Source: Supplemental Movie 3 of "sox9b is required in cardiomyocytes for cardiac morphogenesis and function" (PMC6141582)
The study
The authors ask what the transcription factor gene sox9b does in heart muscle cells. They built a truncated, dominant-negative version (dnsox9b) that keeps the DNA-binding domain but lacks the C-terminal transactivation domain, and used Gal4/UAS to express it only in cardiomyocytes.

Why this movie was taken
It is one of a set of movies of beating hearts at 48 and 72 hours post fertilization (hpf), from control fish (expressing tRFP only) and dnsox9b fish. This one shows a single live dnsox9b embryo, Tg(myl7:Gal4VP16;UAS:dnsox9b-2A-tRFP), at 48 hpf. It is a greyscale brightfield movie at 20x magnification, in one panel with black side borders; no fluorescent marker is shown. Red labels on the left read "Ventricle" (upper) and "Atrium" (lower), placed beside the two chambers. No clock or scale bar is visible in the frames supplied, and the frame interval is not stated.

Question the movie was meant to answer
How do the two heart chambers look and move over the cardiac cycle in an embryo expressing dnsox9b in its cardiomyocytes, and how does blood move through them?

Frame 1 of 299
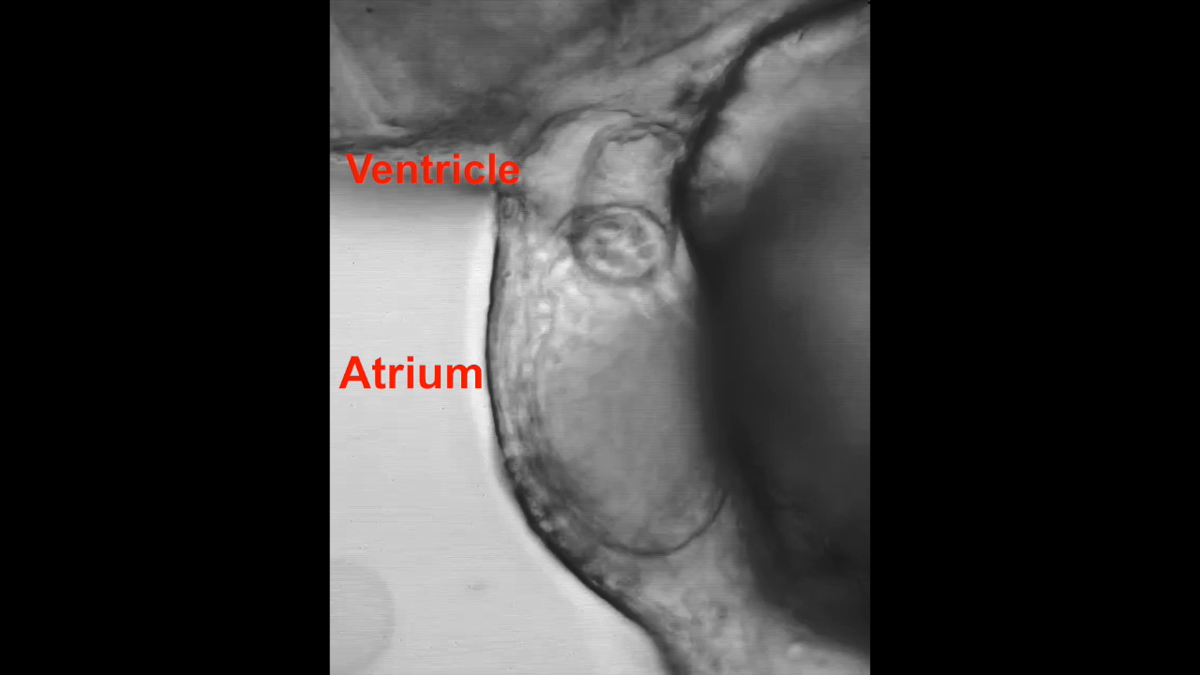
This is the two-chambered heart of a living 48 hpf embryo, lying in the pericardial cavity between the body wall and the opaque yolk. Blood normally enters the atrium from the venous pole, crosses the atrioventricular canal, and is ejected by the ventricle into the outflow tract. By this age the tube has typically looped, the chambers are ballooning, and the canal's endocardial cushions are beginning to form the valve that will limit backflow.

Here the cardiomyocytes express dnsox9b, which should occupy Sox9b target sites without activating them, so the movie tests whether blocking that programme in muscle alone alters chamber shape, contraction or flow. In the paper's control movie of the same age, distinct blood cells pack both chambers; here neither chamber shows such a packed column. One embryo of each kind can show a difference but not prove its cause.

The ventricle is probably the pale column near the head; the arch outside it looks like pericardial lining, with clear fluid between. Just below, a rounded profile encloses mottled bodies, either blood cells or folded inner wall at the atrioventricular end of the atrium. Toward the tail, a smooth, clear space ends in a thin curved boundary. It could be a distended, cell-poor atrium or fluid in an enlarged pericardial cavity. A still cannot separate these, nor give the phase of the beat; wall motion should help decide.

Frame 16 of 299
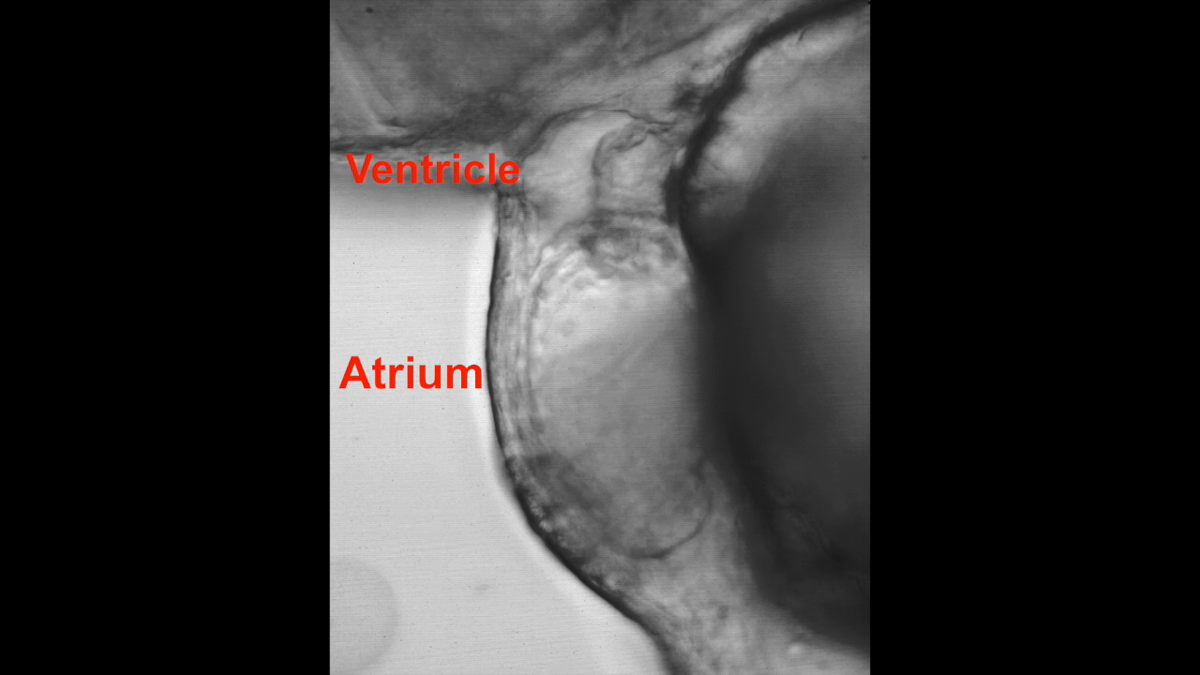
The two chambers change shape in opposite directions, as they should in a sequential beat. The inner arch of the ventricular region narrows, mostly late in the interval, which probably marks ventricular contraction. Below it, the crisp ring flattens and widens, its tailward rim fades, and its headward rim becomes a broad arc continuous with the side wall of the clear space, which bows outward. The myocardium around the atrioventricular end is therefore probably relaxing and stretching as the atrium refills.

That continuity, plus motion of the thin boundary toward the tail, favours a large, cell-poor atrium over pericardial fluid for the clear space. The ring is better read as the tightened atrioventricular end of the atrium. Its mottled contents could be blood cells or cushion tissue; no cell can be followed across the canal, so flow direction remains unknown.

The tailward wall moves inward late, perhaps as a new contraction starts at the venous pole, although passive pulling by the ventricle could do the same.

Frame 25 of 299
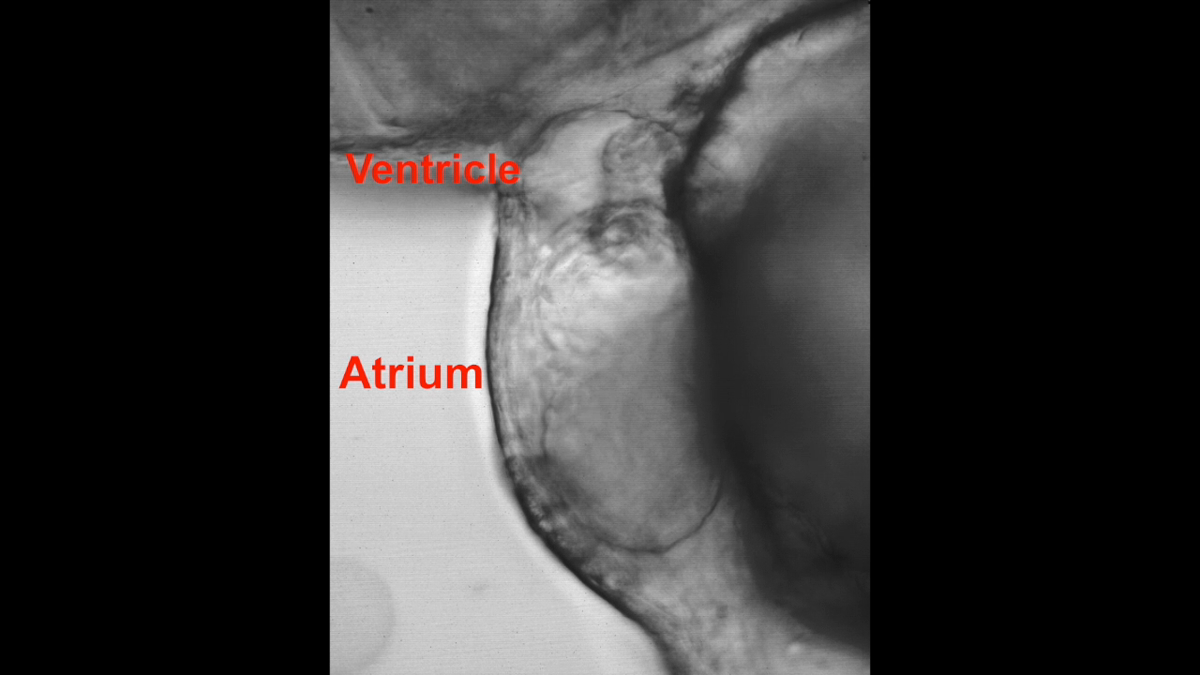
The atrial contraction is under way while the ventricle approaches its smallest. The tailward boundary, which had kinked off the yolk, is already broadening back toward it as the constriction moves headward along the atrium. The side wall peels away from the body wall in its tailward half, most clearly late in the interval, and buckles into folds. Inward movement beginning near the venous pole fits pacemaker-led atrial systole, and it continues after ventricular narrowing has slowed, making passive pulling by the ventricle less likely than I suggested.

At the atrioventricular end, the mottled material darkens and shifts headward together with the arc above it. The shortening ventricle is probably drawing the canal toward itself; the atrial outlet has not yet closed.

The inner ventricular profile shrinks to a small rounded bulb while the arch outside it stays put, so that arch is probably pericardial lining and the clear gap fluid outside the ventricle. No cells can be tracked across the canal, so neither forward filling nor backflow is shown.

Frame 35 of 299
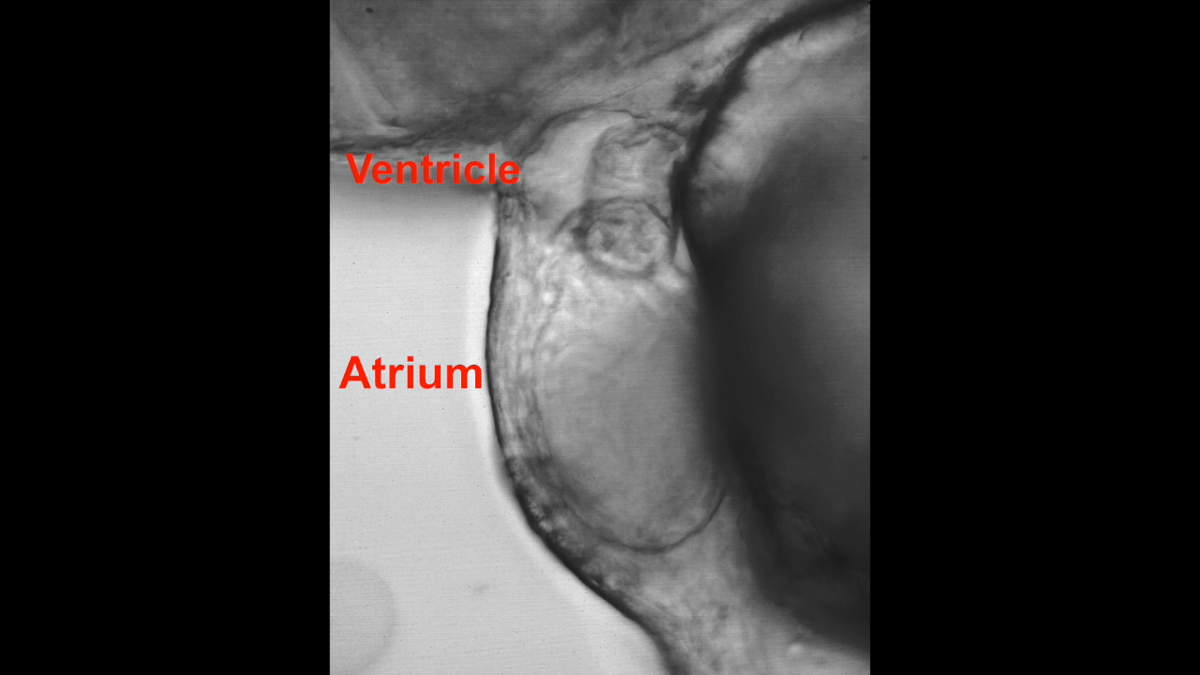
The atrial wave reaches the canal and the ventricle starts to refill. A constriction drawn in from both the side wall and the yolk side travels headward, and the clear space behind it re-expands at once. When it arrives, the atrioventricular end draws into a sharply bounded ring, quickly at first and then holding nearly steady. The adjoining wall pulls off the yolk, opening a narrow wedge, and folds run tailward from the ring. The ventricular profile broadens from its small bulb as the ring closes, so closure of the atrial outlet coincides with ventricular relaxation, as expected for sequential conduction.

The side wall near the tail, which had folded inward, smooths and moves back toward the body wall. A travelling pinch with relaxed chamber behind it favours a large, thin-walled atrium over pericardial fluid, and makes the ring the last atrial segment to be squeezed. Only part of the atrium is contracted at any moment, so the clear space need not shrink much overall. The mottled bodies stay within the ring with no visible crossing, so ventricular widening is only indirect evidence of filling.

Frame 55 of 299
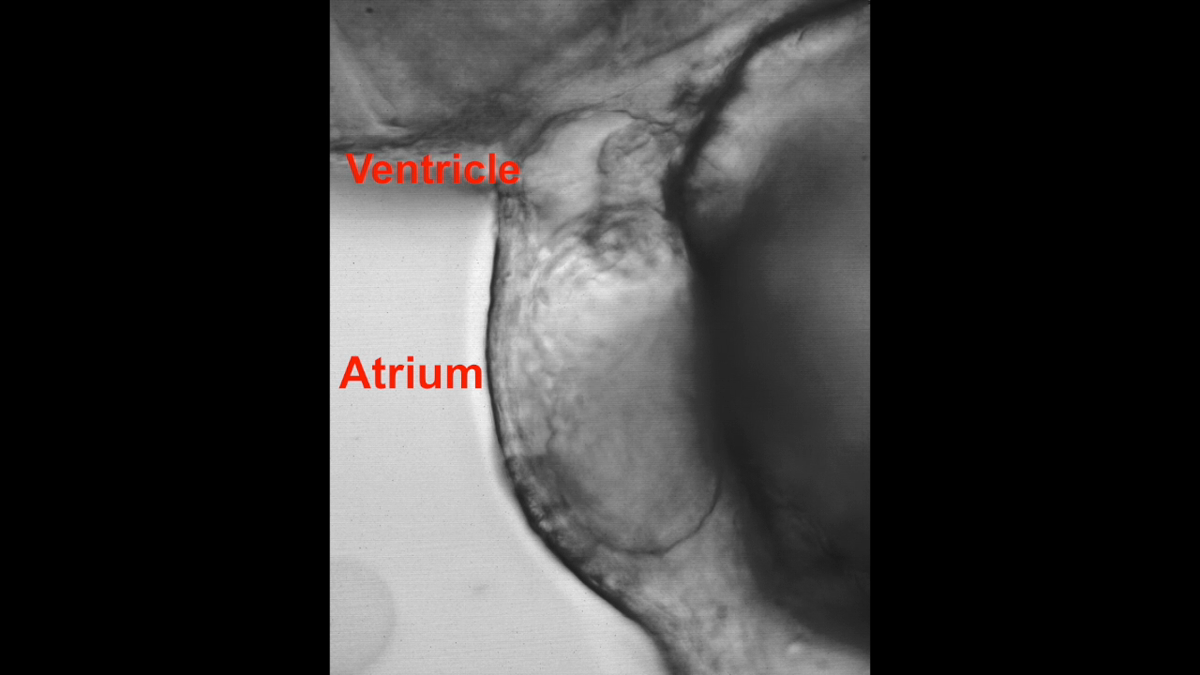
The heart completes one beat and starts another. The ventricle stays broad while the atrioventricular ring flattens, then narrows most of the way to a small bulb, so ventricular systole follows relaxation of the atrial outlet, as expected if conduction is delayed at the canal. In other zebrafish embryos this delay is present from 36 hpf (PMC8558220). The ring's wall spreads into a broad arc continuous with the side wall, and the wedge beside the yolk closes, so the contracted outlet reopens into the clear space. That again favours a large, thin-walled atrium.

As the ventricle narrows, the tailward wall kinks inward beside the yolk and pulls away, and the side wall then starts to fold. The same sequence occurred in the previous beat, about 32 frames earlier, which fits a pacemaker wave from the venous pole, though ventricular pull overlaps in time.

The mottled material loosens as the outlet widens but stays on the atrial side. No stream of cells is visible, so neither forward ejection nor backflow can be claimed.

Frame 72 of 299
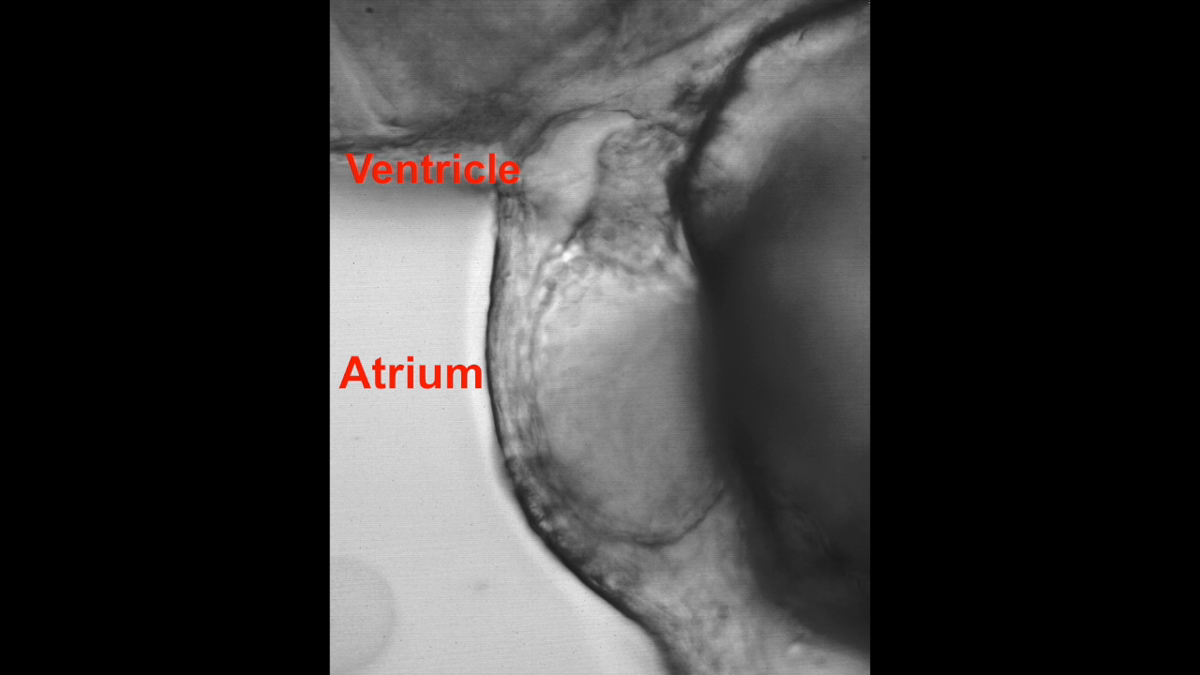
The atrium finishes its contraction and the beat hands over to a refilling ventricle. The folded, mottled tissue behind the canal draws headward and condenses into a closed ring, which pulls off the yolk and reopens the wedge. The side wall meanwhile smooths back against the body wall. This time the ring closes while the ventricle is still narrowing, whereas at the last closure the ventricle was already widening, so the atrium is briefly squeezing toward a contracted ventricle.

The small ventricular bulb widens late, and the ring's headward rim breaks up until its contents merge with the ventricular column in one funnel. That could be the canal opening as the ventricle relaxes, or the tilted canal shifting in focus. I can therefore no longer place all the mottled material on the atrial side, but no single cell crosses, so filling remains an inference.

The clear space keeps nearly its full size while the ring is closed, as expected if the tailward atrium has relaxed and refilled behind the travelling constriction. This embryo alone cannot link any of this to dnsox9b.

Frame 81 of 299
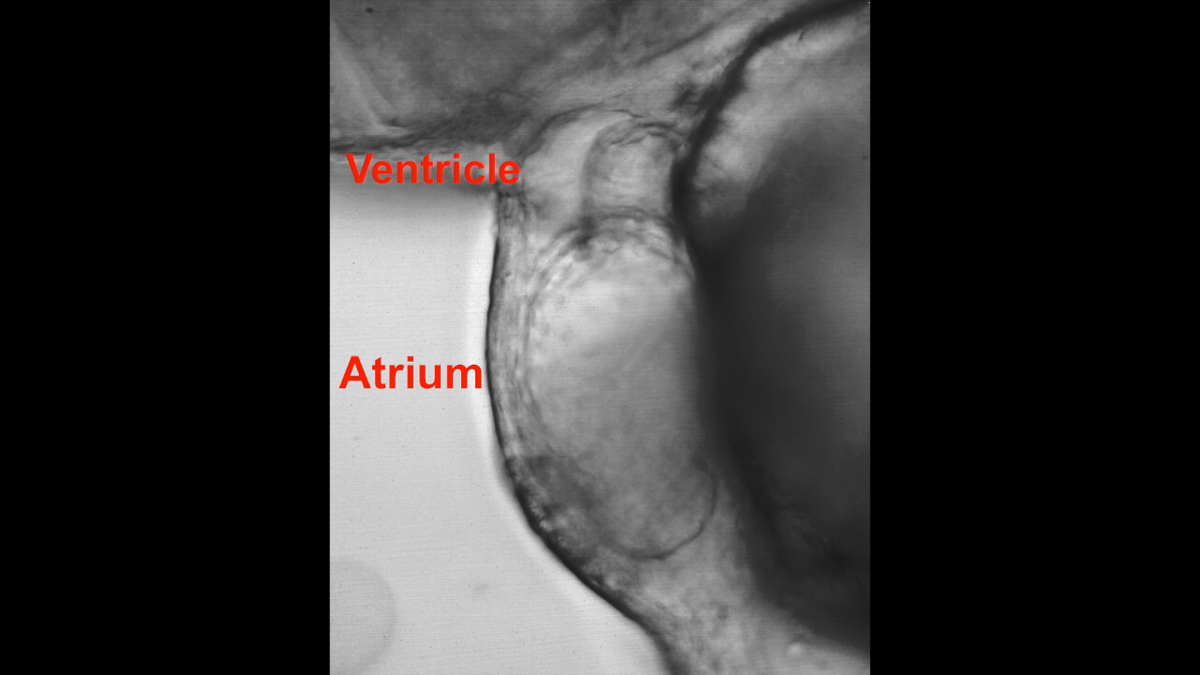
The atrioventricular end of the heart relaxes as the ventricle approaches its broadest shape. The ring behind the canal flattens headward, quickly at first and then slowly, into a thin curved band continuous with the side wall, and the wedge beside the yolk narrows. The ventricle's sides spread apart and its interior clears, as expected if its muscle relaxes and the wall stretches during filling.

The mottling fades from the ring without the ventricle becoming more mottled. This corrects my earlier reading: much of it was probably folded wall or cushion tissue rather than blood cells, although cells could have left focus. The band now crosses the junction, but valve closure cannot be resolved.

The tailward wall rounds away from the yolk while the ventricle is still widening, so ventricular pull is an unlikely cause. The previous two atrial contractions began with the same movement, about 32 frames apart, and this one comes on time, so it is probably the start of the next venous-end contraction. No cell crosses the canal visibly.

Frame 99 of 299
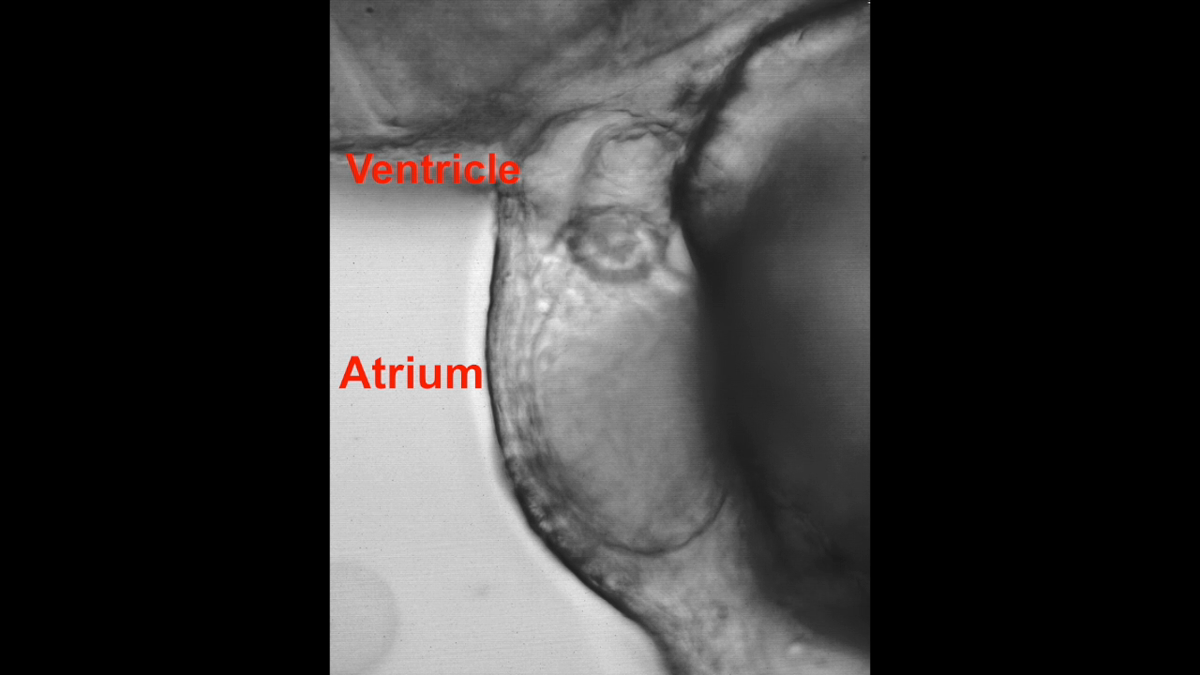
The atrium contracts from its venous end toward the canal, but the ventricle does not beat. The side wall first buckles inward in its tailward half, the folds advance headward, and then the atrioventricular end quickly closes into a ring, tightens and pulls off the yolk. The side wall is smoothing as the ring tightens, and the tailward boundary broadens back toward the yolk, as expected behind a pacemaker-led wave.

The ventricle stays broad and clear, its outer wall even creeping outward, without the narrowing that followed earlier atrial closures. The atrial wave therefore cannot be ventricular pull, and the previous atrial beat has gone unanswered: a dropped ventricular beat, with the impulse lost at the canal or meeting a ventricle that is still refractory.

Mottling returns as the ring tightens. Its pattern closely repeats the one at the first closure, more than 90 frames ago, whereas free blood cells would be reshuffled, so bunched wall or cushion tissue is more likely than trapped cells. The clear space stays large because the atrium behind the constriction has already relaxed. No cell visibly crosses the canal.

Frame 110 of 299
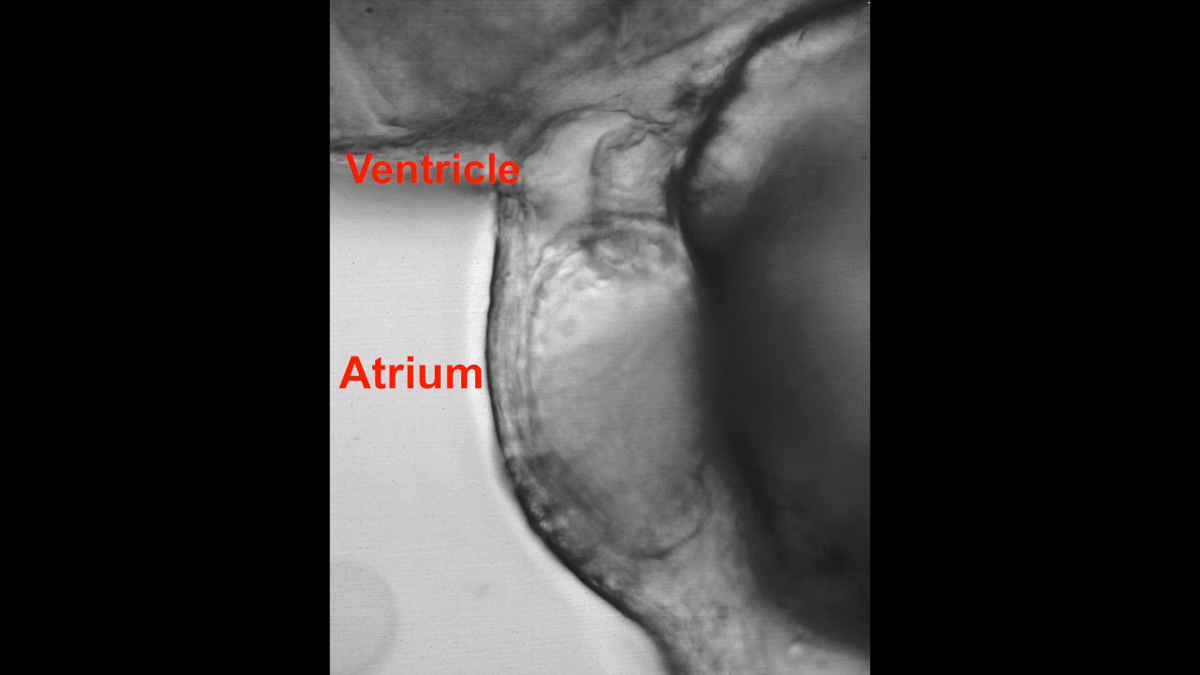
The ventricle now enters systole while the atrioventricular end of the atrium relaxes. The ventricle's outer side moves steadily inward and its wall becomes sharper, as expected if the muscle shortens, though it has not yet reached the small bulb. This contraction follows the atrial closure in the last note, so conduction across the canal works again after the missed beat; one embryo cannot tie the miss to dnsox9b.

The ring's tailward rim loosens first, then its headward rim spreads into an arc joined to the side wall, and the wedge beside the yolk closes. Late on, the tailward wall kinks off the yolk, probably the next pacemaker-led contraction, since the same kink also came on time when the ventricle was not contracting.

Mottled material persists beneath the arc as the outlet widens, in almost the same arrangement as at this phase of the first beat. That points to attached tissue, folded wall or cushion, rather than retained blood cells. No visible cell crosses the canal.

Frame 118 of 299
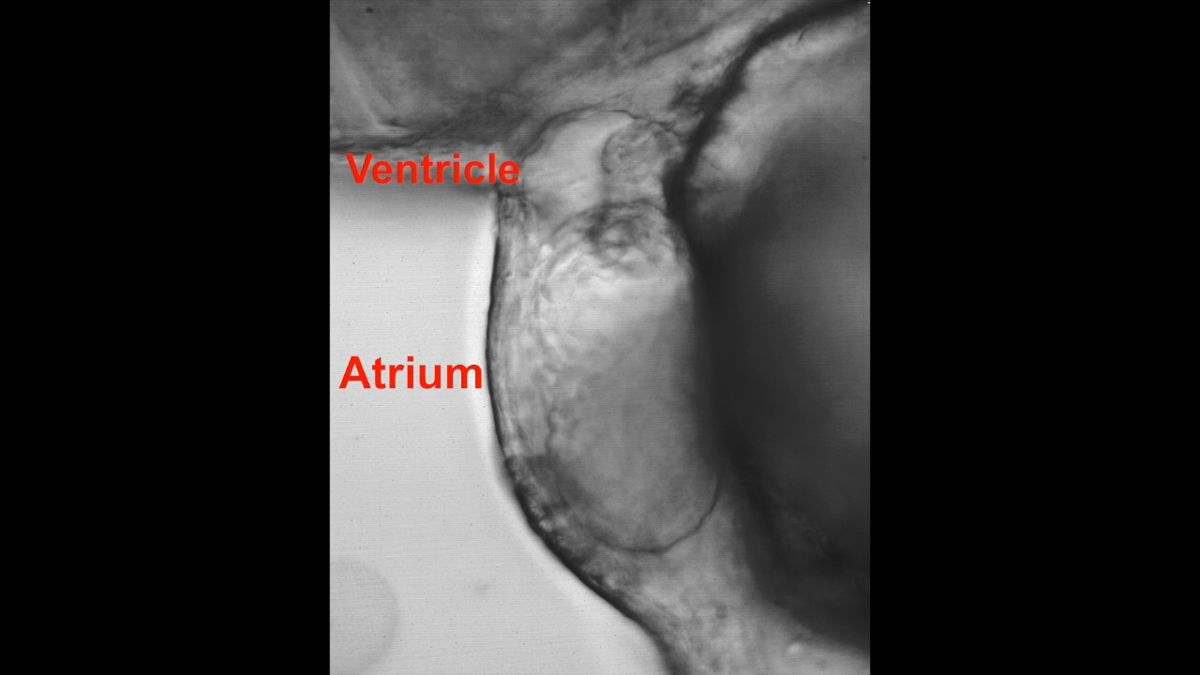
The ventricle nears the end of its systole as the atrium begins its next contraction. The ventricle's outer side keeps moving inward until its profile is nearly a small rounded bulb again. This contraction, absent after the preceding atrial beat, confirms a skipped ventricular beat, probably from a transient conduction failure at the canal or a ventricle still refractory. Conduction also looks quicker after the rest: mid-systole comes about 32 to 33 frames after the atrial wave left the venous end, against nearly 36 in the last beat before the pause. Atrioventricular tissue that recovers during the missed beat would behave this way.

As the ventricle shrinks, the atrioventricular arc domes headward and the wedge beside the yolk stays closed, most simply because the shortening ventricle draws the junction toward itself. The mottled material darkens and shifts headward with the arc, opposite to the direction of any backflow, and no cell visibly crosses.

The tailward boundary rounds away from the yolk first, then the side wall folds in its tailward half, while the outlet is still wide. That order again fits a wave from the venous pole.

